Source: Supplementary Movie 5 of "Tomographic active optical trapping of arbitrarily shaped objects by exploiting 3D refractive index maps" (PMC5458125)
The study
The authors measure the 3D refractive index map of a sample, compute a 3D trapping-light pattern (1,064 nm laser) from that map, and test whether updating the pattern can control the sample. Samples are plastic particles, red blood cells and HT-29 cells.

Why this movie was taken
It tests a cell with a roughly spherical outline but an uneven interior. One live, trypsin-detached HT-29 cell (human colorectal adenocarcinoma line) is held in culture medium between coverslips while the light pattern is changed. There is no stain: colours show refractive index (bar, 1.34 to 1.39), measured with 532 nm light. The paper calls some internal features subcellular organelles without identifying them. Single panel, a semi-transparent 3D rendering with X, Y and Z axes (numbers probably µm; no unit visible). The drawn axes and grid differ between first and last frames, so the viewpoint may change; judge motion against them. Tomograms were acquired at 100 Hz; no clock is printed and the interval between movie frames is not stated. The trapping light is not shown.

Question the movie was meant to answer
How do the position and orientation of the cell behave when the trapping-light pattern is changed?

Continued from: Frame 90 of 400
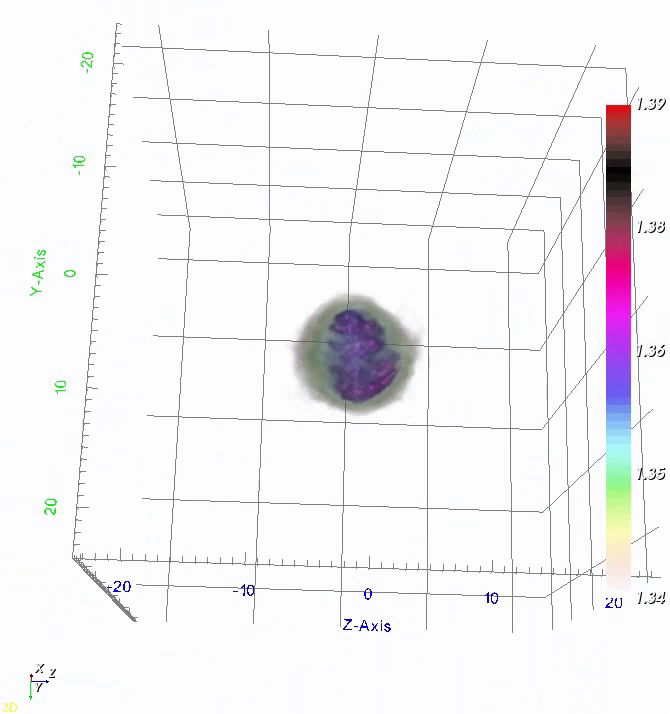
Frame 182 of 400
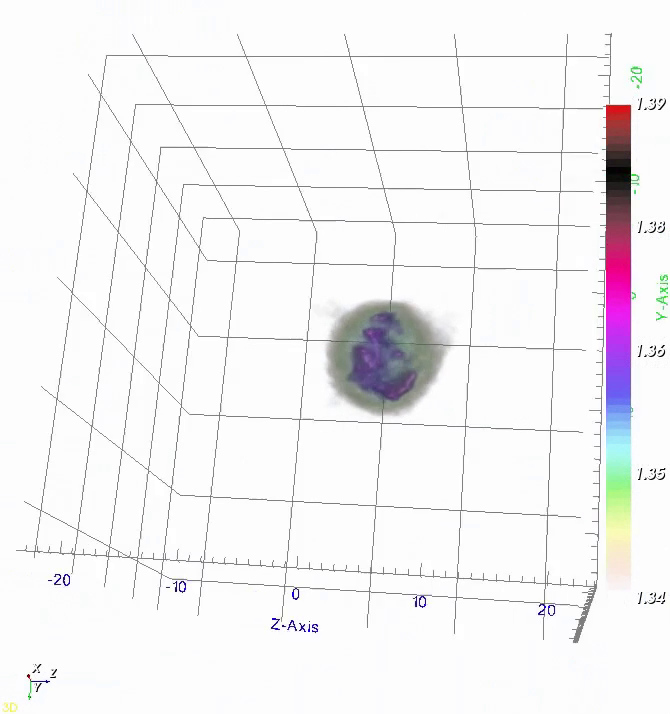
The cell is now moving and probably turning as a whole, supporting the small turn suggested last time. While the axes stay fixed, it shifts about 3 axis units toward higher Z in bursts: over 1 unit at once, a long near-standstill, smaller steps, then a last jump of about 0.7 unit, after which it stays put. Its dense bodies change profile with these bursts. A paler pocket opens toward higher Z, between the slimming lower-Y group and the higher-Y band, which narrows into a sharp bar. The core, which leaned toward higher Z within the outline, ends up leaning toward lower Z. Little of this is a turn within the view plane, so the one-sided cap is probably being carried round about Y, Z or both.

The uneven dry mass could be giving the trapping light its lever for torque, and bursts with pauses fit a pattern updated in steps. Without seeing the light, drift or flow can't be excluded.

The densest material also fades to about half its earlier signal, mostly in the lower-Y group and in steps that partly coincide with the bursts. Changed overlap after a turn or a poorer reconstruction is likelier than real loss of dry mass; organelle redistribution remains possible. The viewpoint swings again only at the very end. A flare recurs on the higher-Z flank, but haze also stands at the lower-Z side, so a reconstruction effect along Z is likelier than a protrusion.

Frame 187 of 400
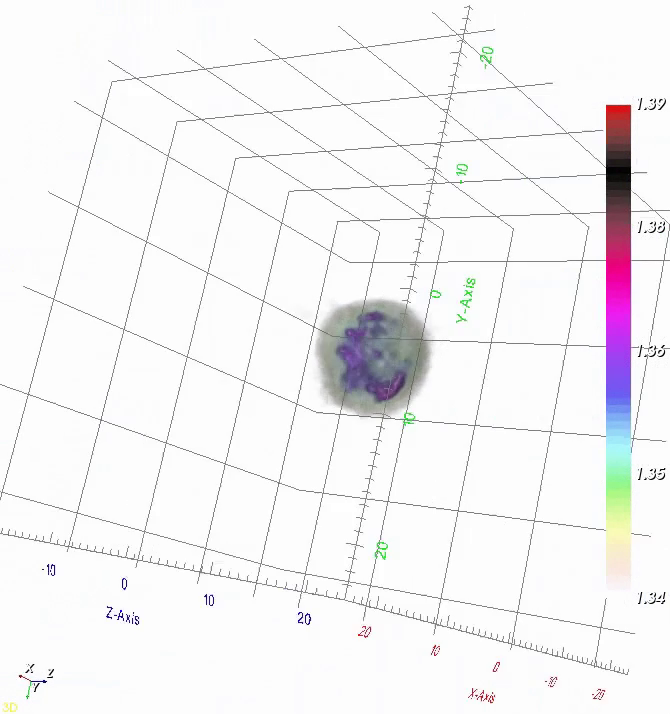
The cell shows no further turn or shift of its own that can be separated from the viewpoint, which swings about Y from nearly X-facing to an oblique view from the higher-X, higher-Z side. The dense bodies change profile smoothly with the axes, so a small trap-driven turn could be hidden.

The new angle does strengthen the case that the cell had already rotated. The dense material forms a beaded arc toward lower Z and higher X, ending in the sharp higher-Y bar, while the paler pocket opens toward higher Z and lower X. During the first circuit the cap lay toward higher X and higher Z, so the whole one-sided arrangement has probably been carried round, at least partly about Y. Its main parts remain recognisable, which favours rotation over organelles rearranging.

The higher-Z flare fades as the view turns, fitting either a narrow protrusion leaving profile or a reconstruction effect along Z; my case for a protrusion is therefore weaker.

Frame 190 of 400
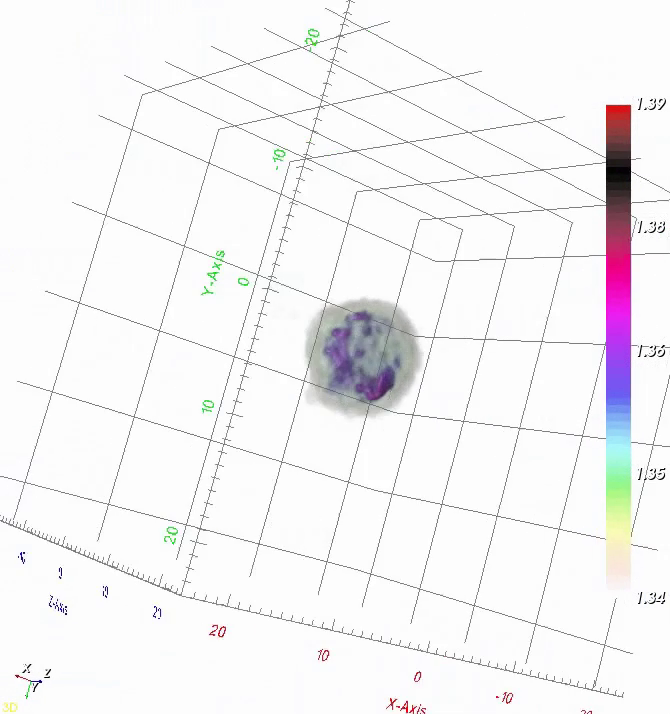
The cell shows no further turn or shift of its own. The viewpoint swings on about Y from the oblique side toward a view closer to along Z, and the dense bodies change profile smoothly with it, so a small turn could still be hidden.

The beaded arc now lies along the lower-Y and higher-X sides, with the dense bar at higher Y. The first circuit showed a similar arc from near-Z views, but passing through this oblique side it showed a hooked group facing a curved band. That difference fits a cell carried partway round about Y with its organelles in place.

Small granules separate from the arc and stand apart over the pocket, which looks smoother between them, again suggesting organelles at another depth. A low bulge comes into profile at the higher-X, higher-Y edge. It may be the earlier bleb-like protrusion, but after a rotation that match is uncertain.

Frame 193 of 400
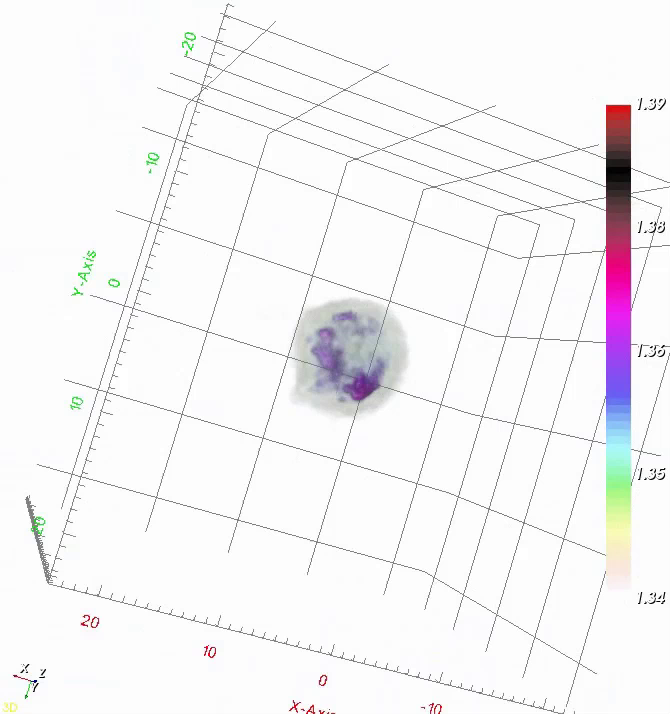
The cell shows no further turn or shift that can be separated from the viewpoint, which swings on about Y to face it almost along Z. Its granules slide across the paler pocket and merge with the higher-X group or fade into weak material at lower Y, as expected of organelles in front of or behind the pocket. The pocket now looks smooth and open toward lower X, still consistent with a nucleus, though unidentified.

The dense material forms a chain on the higher-X side, a small patch at lower Y and the dense clump at higher Y. From this same viewpoint early in the movie, the chain lay at lower Y and the dense signal was about three times stronger. The altered layout again supports a real turn in between; part of it looks like a turn of some 20 to 30° about Z. The weaker signal means that overlap, poorer reconstruction or organelle movement must contribute too.

The bulge sharpens into a blunt corner at the higher-X, higher-Y edge, displaced in the same sense as the chain by about 20°. That supports its being the original protrusion. If so, its place still on the higher-X side means that the cell's turn about Y was probably modest, less than "carried round" implied.

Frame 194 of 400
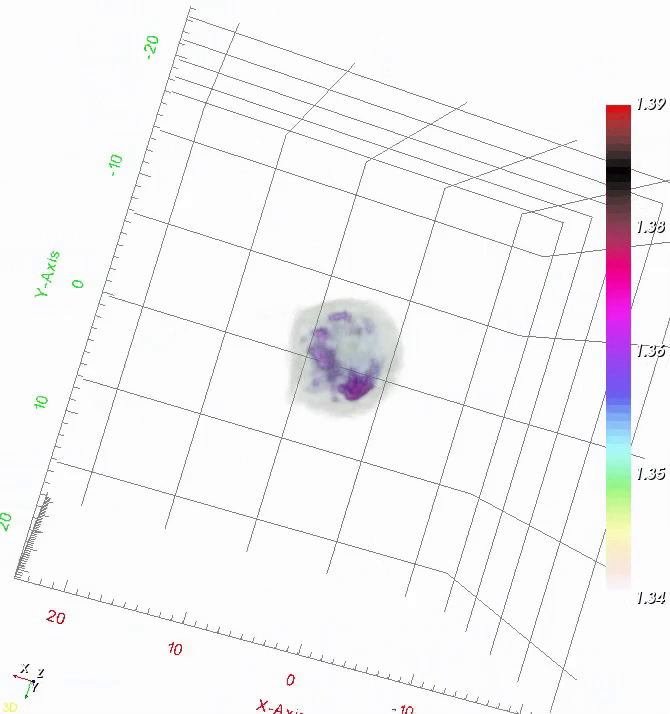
The cell shows no turn or shift of its own in this single step. The viewpoint swings a little farther about Y, closer still to facing along Z, and the dense bodies change profile with the axes, so a small turn could still be hidden.

The new angle separates small granules from the higher-X chain, and they now stand apart in the paler zone between it and the cell edge. They were probably in front of or behind the chain, so they look like separate organelles at another depth rather than bodies that have just moved outward. The higher-Y clump broadens and its side arm weakens, as expected of a bar seen less edge-on.

The pocket stays smooth and is bordered by dense material on its higher-X and higher-Y sides, so the one-sided arrangement is intact. The higher-X flank now looks flatter, ending in the same blunt corner, which suggests a broad, low bulge more than a narrow bleb.

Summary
The system is one live, detached HT-29 cell. Its outline is nearly round, about 12 to 13 axis units across, probably because cortical tension rounds it up, but its dry mass is lopsided: dense granular material, probably crowded organelles, caps one side of a paler pocket at about 1.35. Higher-index material is drawn toward bright light, so this asymmetry could let a shaped trap exert torque.

From frames 1 to 75 the viewpoint made about one and a quarter circuits. The second pass repeats the first down to single granules and noise wisps, so this is almost certainly one tomogram redrawn; it maps the cell but says nothing about stability. With the axes then fixed facing nearly along X, the cell began to move at frames 88 to 90. By frame 181 it had shifted about 4 axis units toward higher Z, in bursts (88 to 94, 121 to 129, 167) with long pauses, while the pocket opened and the core changed its lean from higher to lower Z. From 181 to 195 the viewpoint swung back to exactly the view of frame 1. The step-by-step notes end at frame 194; the rest of the file adds a second fixed-axis stretch, frames 195 to 343, seen nearly along Z. There the dense bodies and the flank bulge turn together about Z in one sense, again in steps with pauses, while the cell's centre moves only about 1 unit. The viewpoint then swings again to the end. No clock gives real times.

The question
Position and orientation both changed. Position changed mainly along Z, by about 4 units, up to frame 181. Orientation changed at least twice. Between frames 1 and 195, which share the same viewpoint, the dense layout and the bulge lie some 20 to 30° farther round about Z, with an additional out-of-plane part, perhaps about Y, that I could not measure. Between frames 195 and 343 the cell turned much farther in the same sense: about 80° judged from the dense bodies followed step by step, and up to about 140° judged from the bulge. The landmarks disagree, so some of the turn was out of plane or the contents shifted, but the direction is clear. This second stretch is the strongest evidence of controlled-looking rotation, because the axes are fixed and the cell turns almost in place.

Stepwise turning with pauses fits a pattern updated in steps and holding the cell between updates. But the trapping light is not shown, so I cannot match motion to updates or exclude drift or flow.

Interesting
1. The pale pocket may be a nucleus with organelles crowded to one side; my confidence is moderate. In other human cell lines nucleoplasm is slightly less dense than cytoplasm (PMC7732746). An alternative is that some dense material is chromatin: condensed chromosomes in dividing HT-29 cells measured 1.367 at 442 nm, against 1.356 for cytoplasm (PMC3500303). A live DNA dye, with mitochondrial and lipid-droplet dyes, imaged alongside the index map would test it.

2. The dense signal dropped while the cell moved. In the fixed X-facing view it fell to about half, mostly between frames 106 and 167, and in the same Z-facing view it is about one third as strong in frame 195 as in frame 1. The higher-Y clump stays dense while the lower-Y group weakens most. The signal then stays roughly level to frame 343, which argues against steadily progressing damage from laser heating. Changed overlap, or reconstruction error that depends on how the cell is oriented, is likelier; organelle redistribution is possible. My confidence in a biological change is low. Total dry mass and granule volumes could be compared across tomograms, with an untrapped control and varied laser power.

3. The flank bulge is probably a lasting protrusion. It stands about equally high above the outline in frames 1 and 195, and from 195 to 343 it is carried round from the higher-X, higher-Y flank through the higher-Y side to the lower-X flank, in the same sense as the dense bodies. A bleb that forms and retracts would not do that. My confidence that it is one persistent feature is moderate. Membrane and actin labels, with and without myosin inhibition, would show whether a stiff cortex or a stalled bleb sustains it.

